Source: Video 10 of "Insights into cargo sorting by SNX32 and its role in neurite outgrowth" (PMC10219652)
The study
The authors examine SNX32, a PX-BAR family sorting nexin, in cultured cell lines. They ask which proteins it associates with, whether it acts in the intracellular transport of membrane cargo proteins, and whether it matters for neurite growth. One candidate cargo is Basigin (BSG, CD147), a transmembrane immunoglobulin superfamily protein.

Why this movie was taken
It is a live-cell companion to fixed-cell images of the two proteins. Mouse neuroblastoma Neuro2a cells express doxycycline-induced GFP-SNX32 (green) and Myc-tagged BSG (magenta); the caption says BSG is stably expressed, the methods say transiently. BSG was labelled live with anti-Myc antibody for 1 h at 4°C, unbound antibody was washed off, and an Alexa 647 secondary was added, before confocal imaging at 37°C. Green and magenta overlap appears whitish. Single merged panel; frames about 6.4 s apart, for about 5 min (printed clock 00:00 to 04:59, apparently min:s; the caption says 4 min 49 s). White arrowheads were added by the authors to point out selected spots. Scale bar 10 µm.

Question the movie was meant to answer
How are the GFP-SNX32 and Myc-BSG signals distributed relative to each other, and how do they behave over time?

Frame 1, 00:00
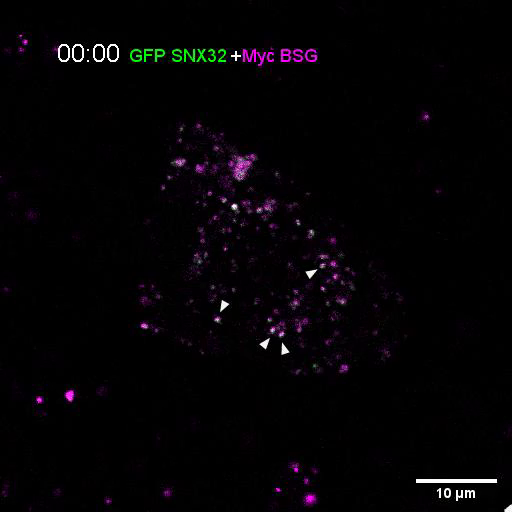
The system is the endosomal sorting pathway of a Neuro2a cell. BSG is a membrane protein that in other cell types enters largely without clathrin and is often recycled to the surface (PMC6561952). SNX32 is cytosolic but can dock on endosomes: in this family, its PX domain appears suited to grip cargo tails rather than lipids, while its BAR domain pairs with SNX1 or SNX2, whose dimers hold it on the membrane and help bend tubular carriers (PMC10768393). Antibody binding at 4°C, when endocytosis is nearly stopped, tags BSG exposed at the surface, and warming lets that cohort be followed. The test is whether it enters SNX32-bearing compartments and travels with them.

At the start of imaging, tagged BSG is already in discrete puncta throughout the cell footprint, with no continuous surface rim, so much of it has probably been internalised. Antibody-clustered patches still on the plasma membrane could look similar, and a larger BSG-rich aggregate near one end could be clustered endosomes or surface patches. GFP-SNX32 overlaps BSG at the arrowed spots and several others, but many puncta are mainly BSG and a few are richer in SNX32, so the overlap is partial. The BSG-only spots outside this cell may belong to neighbours with little GFP-SNX32, or be stray antibody. One frame cannot show co-transport, and overlap at this resolution does not prove binding.

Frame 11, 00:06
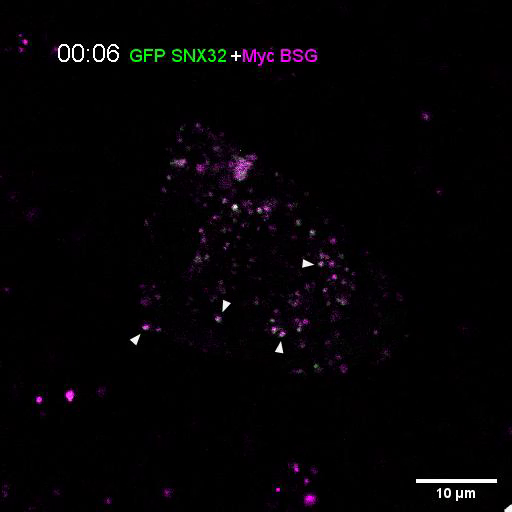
Most SNX32- and BSG-bearing compartments are held nearly in place over these six seconds. The arrowed double-positive spots that can be matched shift by only about 0.2 µm and keep both signals, as does the brightest double-positive punctum toward the aggregate end. That modestly favours SNX32 and BSG sharing a compartment over a chance crossing, but small, shared displacements are not yet convincing co-transport.

Such confinement would fit endosomes tethered to the cytoskeleton or pausing between motor-driven runs, though slow surface patches would also stay put. Endosomes elsewhere can run at about 1 µm/s, so a fast carrier could cross several micrometres between frames and lose its identity. Among the crowded puncta near the paired arrowed spots, a blurred BSG group now looks like separate dots. Small endosomes may have shifted apart or changed focus; fission cannot be claimed. The newly arrowed spot at the cell margin was already present and remains mainly BSG, and the large aggregate is unchanged.

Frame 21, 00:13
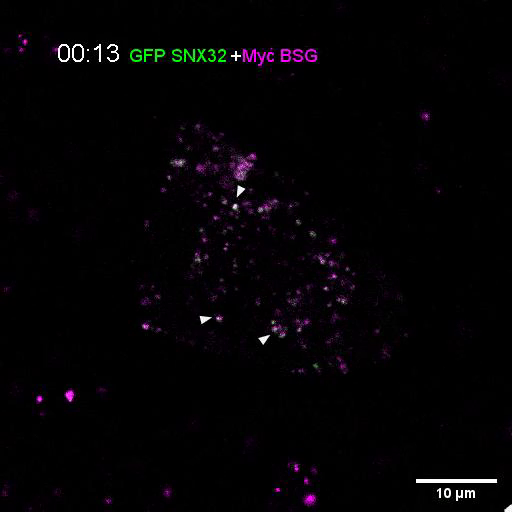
SNX32 and BSG stay together on slow compartments for a third consecutive frame. The brightest double-positive punctum, now arrowed below the aggregate, has barely moved in 13 s and keeps both signals, as does the isolated arrowed spot near the cell's lower edge. Such persistence makes a passing overlap less likely and fits BSG held in an SNX32-bearing endosome. Individual SNX32 molecules could still be exchanging with the cytosol, and with so little movement, co-transport remains untested.

The arrowed pair also persists as two double-positive spots a little over 1 µm apart. Both dim slightly, and in one the SNX32-richer part now lies beside the BSG-richer part. That could be a subdomain of one endosome or a close neighbour tilting into view; no spot departs, so budding of a BSG carrier is not seen.

An SNX32-rich punctum at the lower margin still has modest BSG, while a BSG-rich compartment near it has almost no SNX32. These look like persistently different compartments, so SNX32 recruitment probably does not depend on labelled BSG alone. The BSG-rich spot on the other margin does carry some SNX32, more than the BSG spots outside the cell.

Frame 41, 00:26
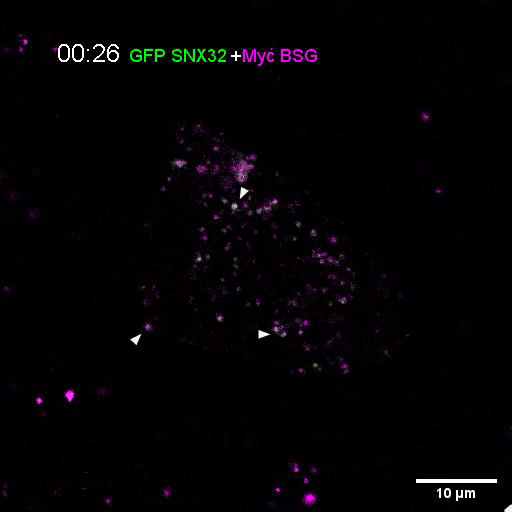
SNX32 and BSG still share largely stationary compartments after 26 s, as expected for endosomes that are tethered or between motor-driven runs. The bright double-positive punctum below the aggregate stays within about 0.2 µm but becomes dimmer and more diffuse, perhaps by tilting or drifting from focus. In the isolated lower spot, BSG weakens relative to SNX32 at 00:19 and then recovers. Such a reversible change does not show cargo leaving.

The arrowed pair remains two spots about 1 µm apart. One stays BSG-rich; the other loses BSG faster and now looks SNX32-richer. Tilting of a mixed endosome or of two neighbours could do this as well as sorting.

The newly arrowed marginal BSG spot has moved inward by about 0.4 µm since the start, and the isolated spot and one of the pair have shifted about 0.3–0.4 µm the same way, while BSG outside the cell stays fixed. Part of this movement is therefore probably local cytoplasm or cortex carrying its endosomes, and it is too little to establish directed transport. A BSG spot on the opposite flank, arrowed at 00:19, cannot be followed confidently to 00:26; it may have moved or left focus.

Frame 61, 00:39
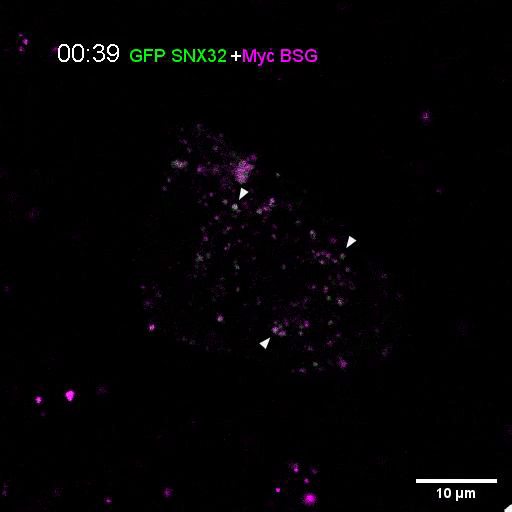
The BSG-rich compartment at the cell margin continues to creep inward, while the main SNX32/BSG compartments stay held in place. It moves another 0.4–0.5 µm in 13 s, in the same direction as before, and the isolated double-positive spot nearby does not move in this interval, so whole-cell drift is unlikely. At about 0.03–0.04 µm/s, this is far slower than a sustained motor run. It could be a tethered endosome pulled in short steps, or a surface patch carried by cortical actin flow. Its SNX32 signal is weak, but higher than on BSG spots outside the cell, and moves with BSG. This is a small shared displacement, not evidence that SNX32 drives it.

The bright punctum below the aggregate becomes compact again at 00:32 and keeps both signals, so its earlier diffuseness probably reflected focus. In the paired group, the SNX32-richer member now looks richer in BSG; jostling or refocusing could explain this as well as cargo arrival. The newly arrowed spot on the opposite flank was already present and remains SNX32-rich beside BSG-bearing neighbours.

The cell has lost about a third of both signals since the start, whereas BSG spots outside it have lost less than a tenth. Simple dye bleaching does not explain that gap. The endosome layer may be leaving the focal plane, or both proteins may be spreading into carriers too dim to see.

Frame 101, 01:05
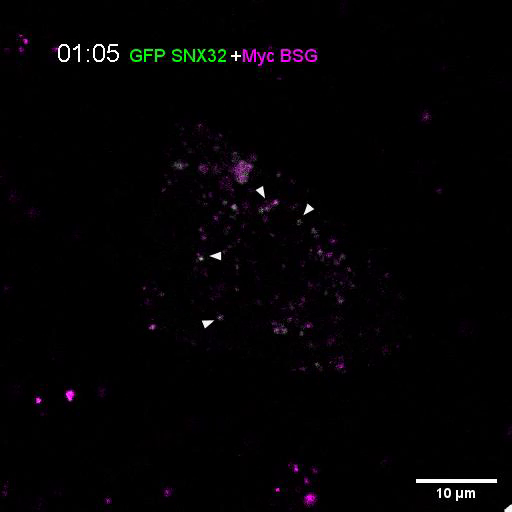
SNX32 and BSG remain together on slow compartments for more than a minute, which supports shared endosomes over chance crossings. The bright double-positive punctum below the aggregate and the isolated lower spot each stay within about 0.2–0.3 µm, despite flickering. The newly arrowed spot on the upper flank was also already there. Active co-transport remains untested, because no double-positive compartment makes a resolvable run.

The BSG-rich marginal compartment stops creeping and holds nearly still for these 26 s. This favours an intermittently pulled, tethered endosome over steady cortical flow, though a surface patch could also stall.

On the flank near that margin, a diffuse SNX32/BSG group becomes a compact double-positive spot by 00:45 and persists beside BSG-richer material. It looked similarly compact at 00:26, so refocusing is likelier than endosomes gathering or fusing. Near the aggregate, a chain of three spots about 2 µm long keeps SNX32 richest at its inner end and BSG richer toward its outer end. They could be subdomains of one endosome or docked neighbours.

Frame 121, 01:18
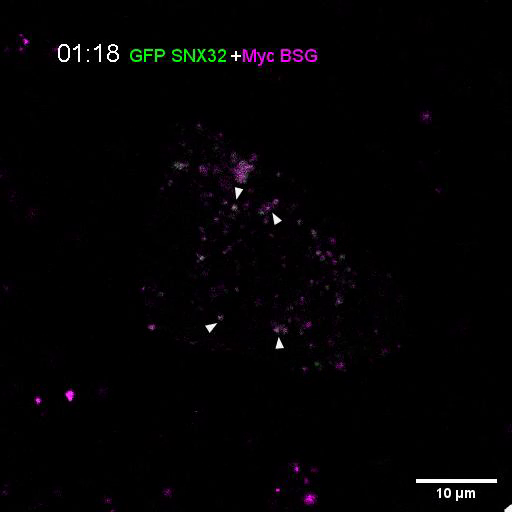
SNX32 and BSG continue to share nearly immobile compartments, consistent with tethered endosomes. The bright punctum below the aggregate and the isolated lower spot keep both signals with no resolvable travel, as does the compact flank spot, now for about half a minute. The BSG-rich marginal compartment also stays put, extending its pause.

The chain beside the aggregate, about 2 µm long, keeps its order: SNX32 is richest at the inner end and BSG toward the outer end, although the outer spot dims slightly by 01:18. SNX-BAR proteins elsewhere coat endosomal tubules, and internalised BSG in other cells is associated with tubular endosomes (PMC6561952), so a beaded tubule is possible. A row of docked endosomes would look the same. No carrier leaves, so fission is not shown.

The arrowed double-positive group toward the lower side is the pair marked since the start. Its SNX32/BSG balance fluctuates while its two spots stay about 1 µm apart, so it adds to the evidence for long-lived overlap but not for co-transport.

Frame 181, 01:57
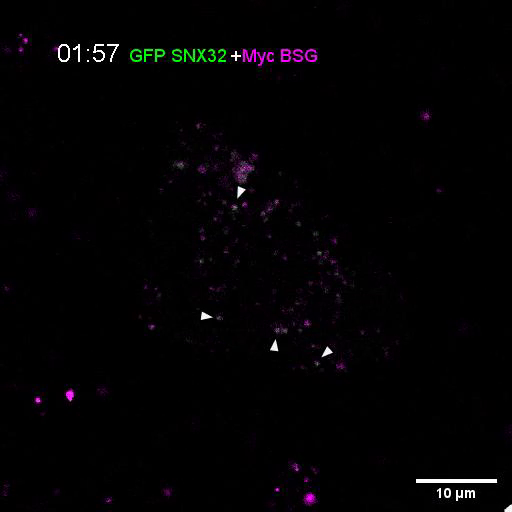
SNX32 and BSG remain together on nearly stationary compartments, so after almost two minutes this movie supports long-lived sharing of endosomes but still not active joint transport. The punctum below the aggregate stays in place with both signals. The isolated lower spot also holds position but flickers, ending dimmer, and the BSG-rich marginal compartment extends its pause.

The double-positive pair toward the lower side still consists of two spots a little under 1 µm apart, the spacing it has roughly kept since the start. Docked endosomes or stable subdomains of one are therefore likelier than a recent fission. The chain near the aggregate also persists, with SNX32 richer toward its inner end through 01:31 and less clearly after. By 01:57 that end has swung downward toward a fainter neighbour, tilting the chain. A tubule or a stable cluster could pivot like this, and no carrier is seen leaving.

The newly arrowed punctum at the lower margin, previously SNX32-rich with modest BSG, has shown more balanced signals since about 01:37. Its BSG holds up or rises while most of the cell dims, so BSG arrival is plausible. Its balance also wavered earlier, so tilt or focus could contribute.

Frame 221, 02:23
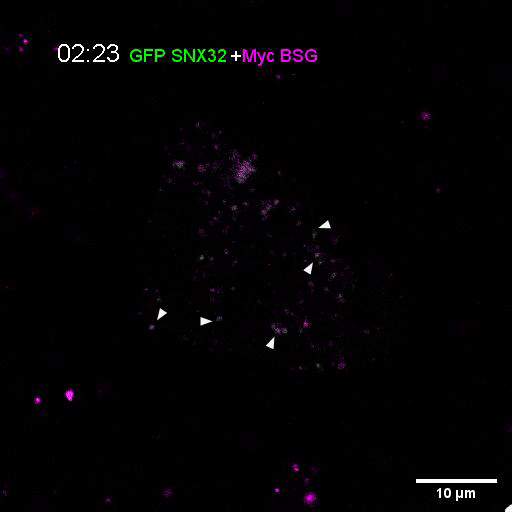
SNX32 and BSG keep sharing confined compartments for another 26 s, still with no joint run. The punctum below the aggregate and the isolated lower spot stay in place through their flicker. The paired spots toward the lower side blur at 02:03 but are side by side again by 02:16, as expected for docked endosomes or stable subdomains.

The BSG-rich marginal compartment, still paused, looks more balanced at 02:23. SNX32 could be docking there, but the change spans only one frame and it has carried some SNX32 all along, so flicker or focus is at least as likely. The lower-margin punctum stays nearly balanced. It does not return to its earlier SNX32-rich state, so its gain in BSG relative to SNX32 lasts and BSG arrival remains possible.

Beside the aggregate, the chain keeps its length of about 2 µm and continues to steepen. Its inner part reads as a short bar with a fainter tail, set slightly apart from the outer double-positive spot by 02:23. The parts turn together, which fits a flexible tubule or a loosely tethered row better than freely jostling endosomes. The newly arrowed flank spots were already nearby; the lower one may have shifted about 0.5 µm, but crowded neighbours make its identity uncertain.

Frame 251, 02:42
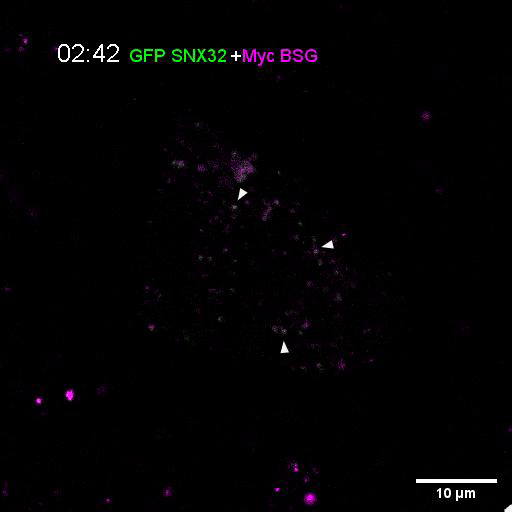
SNX32 and BSG remain on confined compartments. The paired spots toward the lower side, the isolated lower spot and the punctum below the aggregate all stay in place, and their SNX32/BSG balance only flickers. No joint run is resolved.

The BSG-rich marginal compartment loses its balanced look by 02:29 and is BSG-dominated again through 02:42 without moving. The change was brief, so it gives no support for new SNX32 docking on top of the modest signal already there.

Beside the aggregate, the strip is about 2–2.5 µm long and now stands at a steep angle, having turned gradually without falling apart. A flexible tubule or a loosely tethered row of endosomes could pivot this way, and neither is seen shedding a carrier.

The clearest new event is at the upper flank margin, where a small BSG spot, faint at 02:29, becomes bright by 02:36 and persists with little SNX32. A carrier may have arrived or an endosome risen into focus, but no approach is visible. Its appearance again shows that BSG can occupy compartments with little detectable SNX32.

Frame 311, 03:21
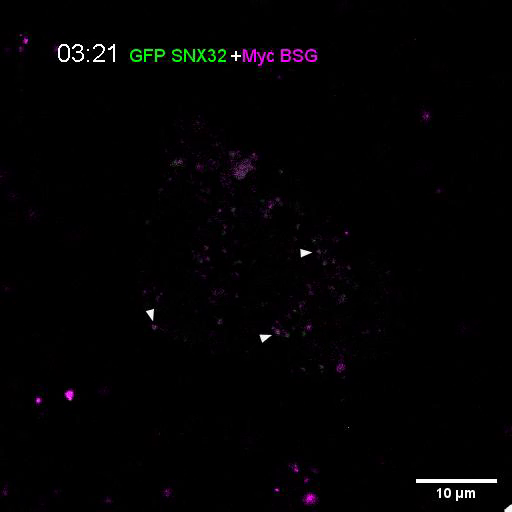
SNX32 and BSG still share their compartments, and several double-positive ones now shift together as one side of the cell slowly deforms. The paired spots toward the lower side move about 0.4–0.6 µm outward and downward over 39 s, and the lower-margin punctum and spots along the neighbouring flank move about 0.3–0.4 µm, while BSG spots outside the cell stay fixed. The isolated lower spot slides about 0.3 µm. Neighbours moving at similar slow speeds suggest endosomes carried by cytoplasm or cortex rather than independent motor runs, so both proteins travel together here but probably passively.

The punctum below the aggregate fades but stays within about half a micrometre, and its balance swings between successive frames. Its SNX32 share is lower than at the start, with no sign of BSG leaving first.

The BSG-rich marginal compartment creeps inward again, about 0.4 µm, in the same direction as the opposite flank moves outward. The shared deformation may be carrying it too, which weakens the case for a specific tug on this endosome. Its balance again looks more even, but only by flicker, so new SNX32 docking remains unproven.

A BSG-rich compartment at the lower margin brightens by 03:08 and stays bright while many others dim. BSG vesicles may be gathering there, or it may have come into focus; little SNX32 accompanies it.

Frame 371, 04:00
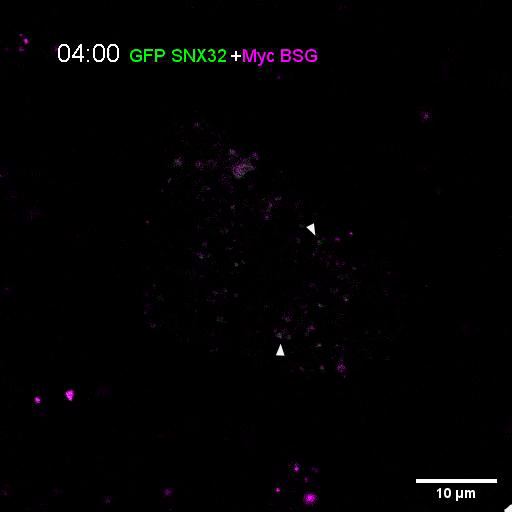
SNX32 and BSG remain on confined compartments, and their measurable joint movement looks passive. On the upper flank, the small BSG spot at the margin moves outward gradually by about 0.5 µm over 39 s. Spots deeper in the same flank shift almost as far in that direction, and the double-positive pair toward the lower side moves another 0.3–0.5 µm outward, while bright BSG spots outside the cell stay fixed. A slow local stretch of cytoplasm or cortex could carry all of them, with no need for motor-driven transport. The BSG-rich compartment on the opposite margin no longer follows and slips back slightly while fading, so the deformation is not uniform across the cell.

The pair keeps its two spots, but its BSG-dominated look becomes more balanced with SNX32. SNX32 recruitment or BSG departure could do this. However, BSG weakens in many compartments and in faint spots outside the cell, so bleaching or focus is likelier. The strip near the aggregate loosens into dimmer spots again, without a carrier that can be followed away.

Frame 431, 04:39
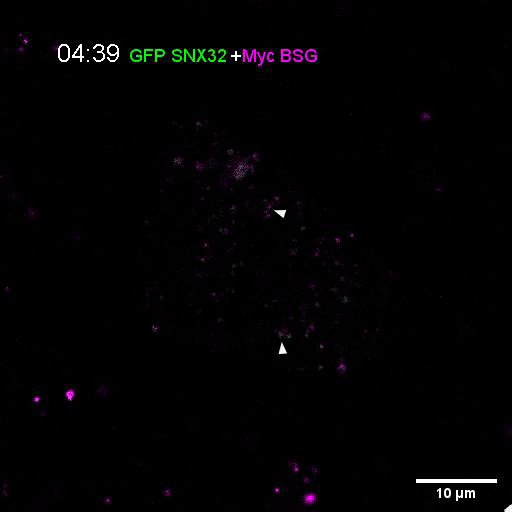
SNX32 and BSG still share confined compartments, and no double-positive spot makes a resolvable run in these 39 s. The paired group toward the lower side remains within a fraction of a micrometre while its balance flickers. An arrowed double-positive spot in the cell interior also stays put from 04:13 to 04:33, as expected for tethered endosomes.

The strip beside the aggregate keeps its position and roughly 2 µm length. It looks more balanced with SNX32 at 04:33 but BSG-rich again at 04:39, so this is flicker rather than cargo sorting. No departing carrier can be followed.

The BSG-rich marginal compartment brightens by 04:20 and ends about 0.4 µm farther inward, while the margin spots on the upper flank nearly stop. Such stop-start, uneven shifts fit local cytoplasmic or cortical deformation, though intermittent pulling on an endosome remains possible. The SNX32-rich spot arrowed on the upper flank at 04:00 can no longer be identified; loss of focus, movement and SNX32 release cannot be distinguished.

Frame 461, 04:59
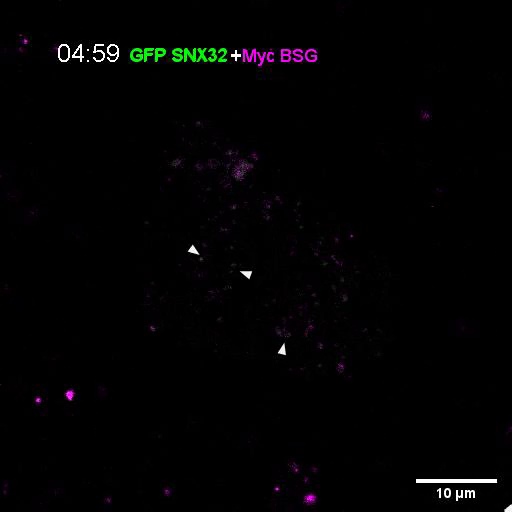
SNX32 and BSG end the movie still sharing confined compartments, with no joint run in these last 20 s. The two newly arrowed interior spots were already present at 04:39 and shift by about 0.2 µm or less. They now look dimmer, with SNX32 more prominent, but faint BSG spots outside the cell also fade, so bleaching or focus is likelier than cargo leaving. The paired group toward the lower side and the strip beside the aggregate also hold position; the strip separates into a few dots without a departing carrier.

The BSG-rich marginal compartment slips back outward by roughly 0.3 µm, undoing most of its recent inward step. This back-and-forth fits a tethered endosome or local cytoplasmic deformation better than directed transport.

Over five minutes, the movie supports partial, long-lived overlap on largely stationary, probably endosomal compartments. It does not show SNX32 binding BSG, sorting it or driving its transport, and fast carriers could be missed between frames.

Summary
BSG is a surface protein that cells can internalise and often recycle; SNX32 is cytosolic and in this family reaches endosomes by BAR-domain pairing with SNX1 or SNX2, leaving its PX domain to bind cargo tails (PMC10768393). Antibody tags a surface BSG cohort in the cold, and warming lets it be followed. At 00:00 tagged BSG is already punctate, so much of it has probably been internalised, and SNX32 marks these compartments to very different degrees. About nine in ten bright puncta have a match within 0.5 µm in the next 6 s image, against about one in ten by chance, as expected for tethered endosomes. The punctum below the large BSG aggregate and the isolated lower spot stay within about half a micrometre for five minutes. The double-positive pair toward the lower side stays two spots but drifts, mostly between 02:42 and 04:00, together with the neighbouring flank. The BSG-rich marginal compartment creeps inward to 00:39, pauses for about two minutes, then moves again from about 02:42, netting about 1 µm. The strip beside the aggregate slowly tilts, but no carrier is seen leaving. Both signals in the cell fall by 70–75%, while BSG spots outside lose about half or less. Bleaching alone therefore explains the fading poorly; lost focus or dispersal into dim carriers may add to it.

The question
Partly answered. SNX32 and BSG overlap partially: the arrowed spots at 00:00 and 00:26 show both signals, while other puncta are mainly BSG and a few, such as one at the lower margin, are SNX32-richer. Several double-positive compartments can be followed to 01:57 and more faintly to 04:59, so chance crossing is unlikely. They flicker and move slowly. The pair and flank spots shift together by 0.6–0.8 µm from 02:42 to 04:00, which shows both proteins displaced together but probably passively. No joint run, fission or sorting is resolved. In HeLa cells, 44% of tracked structures bearing the related SNX6 moved more than 1 µm toward the Golgi area in 5 min (PMC2714578), so the compartments followed here are unusually confined, or fast ones were missed at 6.4 s intervals. Overlap does not show binding. Spots after 03:21 are too dim for firm colocalisation claims.

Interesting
1. A BSG compartment at the lower margin keeps almost no SNX32 for five minutes, while an SNX32-rich neighbour becomes lastingly more balanced from about 01:37. SNX32 may mark a particular endosome stage that BSG reaches later, although surface patches, tilt or focus could mislead. The difference is fairly certain; its meaning is not. Test: strip surface antibody with acid, then image with Rab5, Rab11 and LAMP1 markers.

2. The strip beside the aggregate has SNX32 richer at its inner end from the start to about 01:31, and turns from a shallow to a steep angle by 02:42 while keeping its length of 2–2.5 µm. A flexible tubule is possible; a row of endosomes is equally so. Confidence in its identity is low. Test: fast super-resolution imaging or correlative electron microscopy, with a BAR-domain mutant of SNX32.

3. The marginal compartment, which carries weak SNX32, moves in stops and starts, and from 02:42 the opposite flank and the pair shift the same way while external spots stay fixed. Local cytoplasmic or cortical deformation could carry endosomes. The movement is fairly certain, its cause uncertain. Test: image actin and microtubules, then apply latrunculin or nocodazole separately.

